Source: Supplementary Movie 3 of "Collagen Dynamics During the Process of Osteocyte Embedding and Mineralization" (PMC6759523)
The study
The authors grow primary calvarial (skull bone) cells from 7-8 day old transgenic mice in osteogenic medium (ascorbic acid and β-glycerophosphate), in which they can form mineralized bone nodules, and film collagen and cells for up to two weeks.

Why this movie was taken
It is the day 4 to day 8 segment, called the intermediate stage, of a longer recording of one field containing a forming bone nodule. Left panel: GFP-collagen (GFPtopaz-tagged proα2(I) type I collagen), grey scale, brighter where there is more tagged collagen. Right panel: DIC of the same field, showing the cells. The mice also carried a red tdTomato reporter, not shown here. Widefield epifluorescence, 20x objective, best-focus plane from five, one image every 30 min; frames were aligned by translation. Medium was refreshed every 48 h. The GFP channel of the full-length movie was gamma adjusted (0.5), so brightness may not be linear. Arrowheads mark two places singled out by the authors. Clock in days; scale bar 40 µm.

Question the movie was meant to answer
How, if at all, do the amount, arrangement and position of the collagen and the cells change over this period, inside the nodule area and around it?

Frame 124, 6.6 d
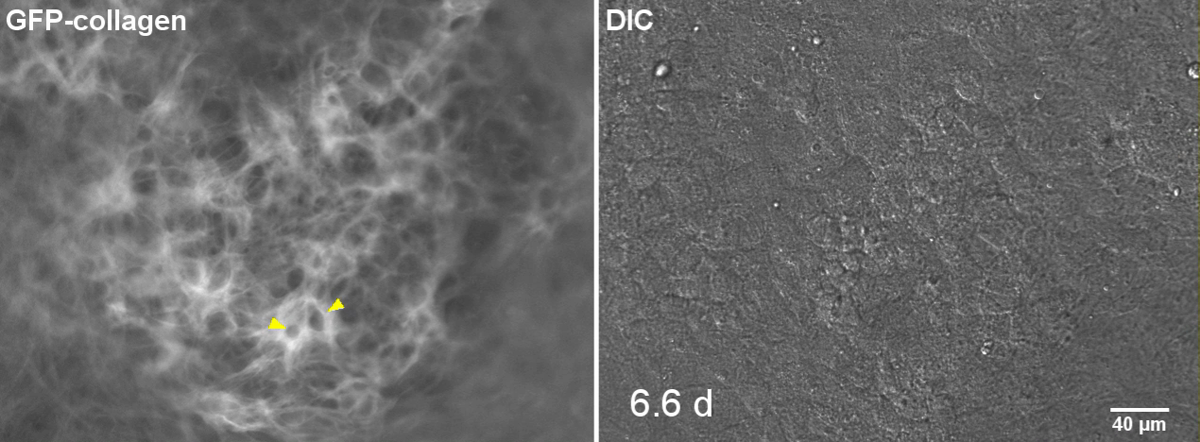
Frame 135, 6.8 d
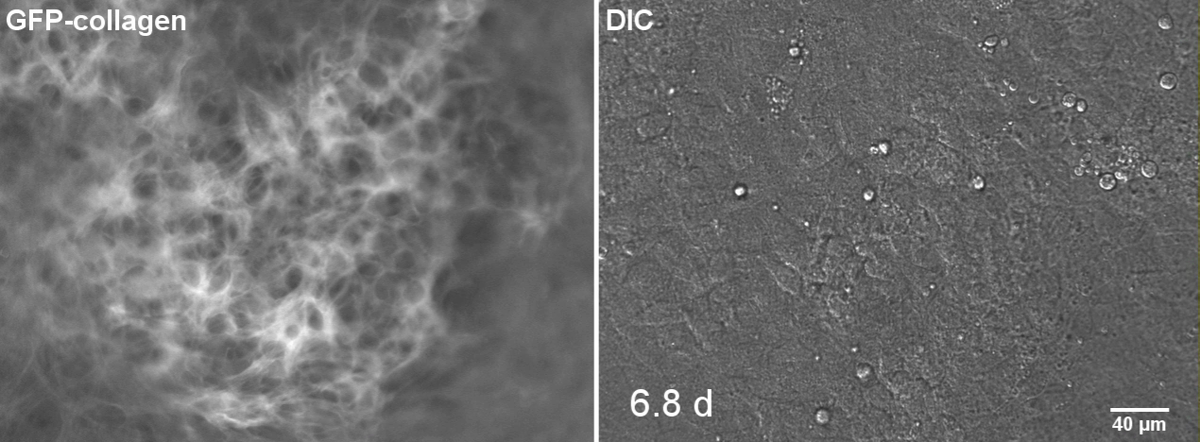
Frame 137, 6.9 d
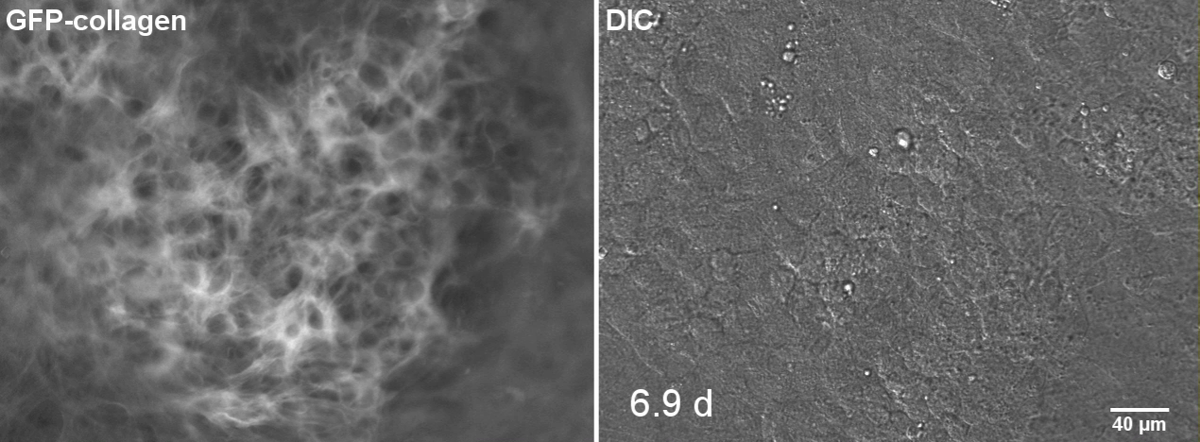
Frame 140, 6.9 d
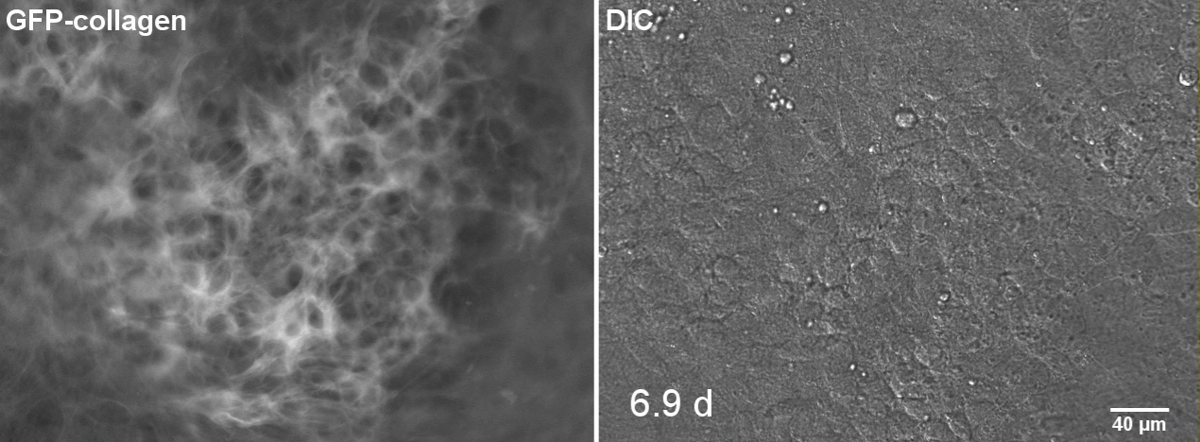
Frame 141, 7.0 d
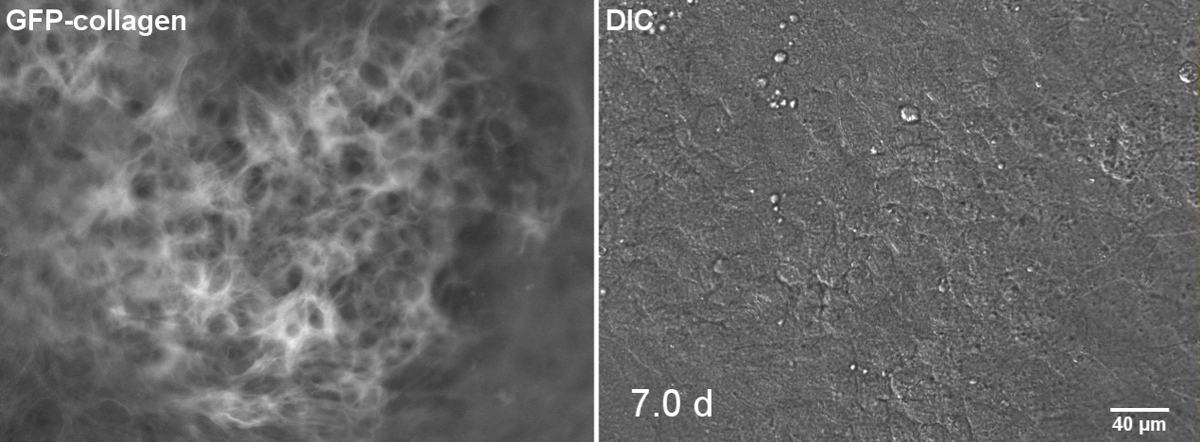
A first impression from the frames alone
Two neighbouring candidate lacunae diverge: one gains signal inside, the other stays dark. Frames: up to about 6.5 d both spaces are darker than their walls. From about 6.7 d the smaller, hook-derived space looks like a pale, even disc inside a bright ring, and it stays so through 8.0 d, while the larger neighbour a few micrometres away remains dark. The earlier notes treat the pair as alike. Inference: the paler space could hold a cell rich in tagged procollagen, could have been roofed or floored by new collagen, or could lie at a different depth. Any of these would mean that adjacent osteocyte spaces are at different stages. The change is near a general brightening of the mesh between 6.6 and 6.7 d, so focus or blur from the bright ring could contribute.

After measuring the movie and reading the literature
One of two bone-cell holes looks paler
Of two neighbouring holes that may later hold bone cells, the smaller was already the paler when first measured, grew paler and then partly recovered; why is untested, and the film cannot show that the two were at different stages.

Bone-forming cells leave cell-sized holes in collagen, which may become osteocyte lacunae. The authors marked two neighbouring holes here. The first reader thought one gained signal from about 6.7 days while the other stayed dark, and inferred different stages.

The tests that would settle the cause cannot be run: the five raw planes, the red channel of this field and confocal sections are not available. What follows concerns one pair in one recording.

The difference in course is real. After undoing the gamma, the small space rises from 0.47 of its ring at 5.5 d to 0.63 at 7.3 d and falls back to 0.58 at 8.0 d; the large stays between 0.30 and 0.36. Other masks and Movie 1, the same recording, agree. But the timing was misread. The pair was already unequal when first measured, nothing changes at frame 124, and the level is not fully kept. Gains like this are uncommon, not unique: 9 of 85 dark spots gained at least 0.06 (approximate tracking).

I lean, at about even odds, towards light mixing in from the walls or from material above or below. The small space is narrower, has the brightest ring of the 85 spots, and was filmed widefield in a multilayered nodule. After 6.7 d its ratio follows DIC roughness above it, at 0.87, and no time shift of the series does as well.

Several results go against that. Ring brightness does not predict paleness across the 85 spots (r = -0.01). In the small space itself the link with ring brightness is 0.84 overall but only 0.21 after 6.7 d. Shrinkage goes with paling before 6.7 d, not after. The DIC link is not general: the median over 85 spots is -0.09, only the small space reaches 0.8, and it is absent there before 6.7 d. The blur simulation depends on a width I could not measure. Something local to this space is therefore likely, and new collagen over it or a cell passing there remain possible.

In Movie 4 the two ratios approach each other by 16.5 d, as contrast falls and with one tracking jump. In Movie 12, red rose in 2 of 2 neighbouring lacunae without a sustained gain in GFP, which gives slight evidence against a procollagen-rich cell.

The source paper explains how this pair formed, and its Figure 2C already shows the left space paler, without comment. It also reports that embedding times differ. Only the interior time course is left as new. Unequal stages are neither shown nor excluded.

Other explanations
1. New collagen roofing or flooring the small space (about 25%). For: net gain 0.474 to 0.576 during deposition; nearby large space unchanged. Against: partial reversal after 7.6 d; no z data. A roof would also be out-of-plane light, so the line between this and the leading account is thin.
2. A cell rich in tagged procollagen in, or passing over, the small space (about 15%). For: transient, local, coincides with rounded cells or rough DIC at this spot. Against: tagged procollagen elsewhere is perinuclear and particulate (PMC8860094), while no bright dot or dark nucleus is seen here; in Movie 12, red rose in 2 of 2 lacunae without sustained GFP gain (1 fell; 1 fell then rose). No red channel for this field.
3. Focal depth or best-focus choice alone (about 10%). For: plane jumps at frames 136-141. Against: the main rise is gradual and follows them; the large space is stable.
4. Gamma, clipping or compression as sole cause: not supported; the difference survives squaring and occurs in two encodings.

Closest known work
PMC6759523 (opened) is the nearest: same two lacunae and how they form. Left as new: only the time course of the interior in one pair. It also reports asynchronous embedding in general (86 cells, 4 movies; three routes, about day 8 against days 12-13), so neighbours at different stages would be unsurprising.
PMC8860094 (opened, passages): GFP-tagged procollagen inside cultured cells; no lacunae.
PMC11469304 (opened, passages): FIB-SEM of osteocyte network and mineral in forming human osteons; fixed tissue.
PMC6425932 (Lu 2018; the source paper says cells there push collagen into holes): not in the open collection, so not checked.
PMC11324773: abstract listing only.

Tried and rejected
Withdrawn from my first draft: the label 'artefact' and 70% for blur, since the cause is untested and several tests went against it. Also withdrawn: that Movie 12 shows GFP paleness to be a poor guide to stage; the two ratios differ at the start and end but are close at 7-8 d (0.64/0.67), and the right position lies near an arrowhead.
Tests: step at 124/125, none. Clipping, not in checked frames. Masks and re-encoding, the gain survives. Ring brightness across 85 spots, no relation. DIC roughness across 85 spots, no general relation. Radius against ratio, only before 6.7 d. Median ratio of the 85 spots fell from 0.65 to 0.58, partly because they were picked at the last frame. No cell could be assigned to the small space by DIC.

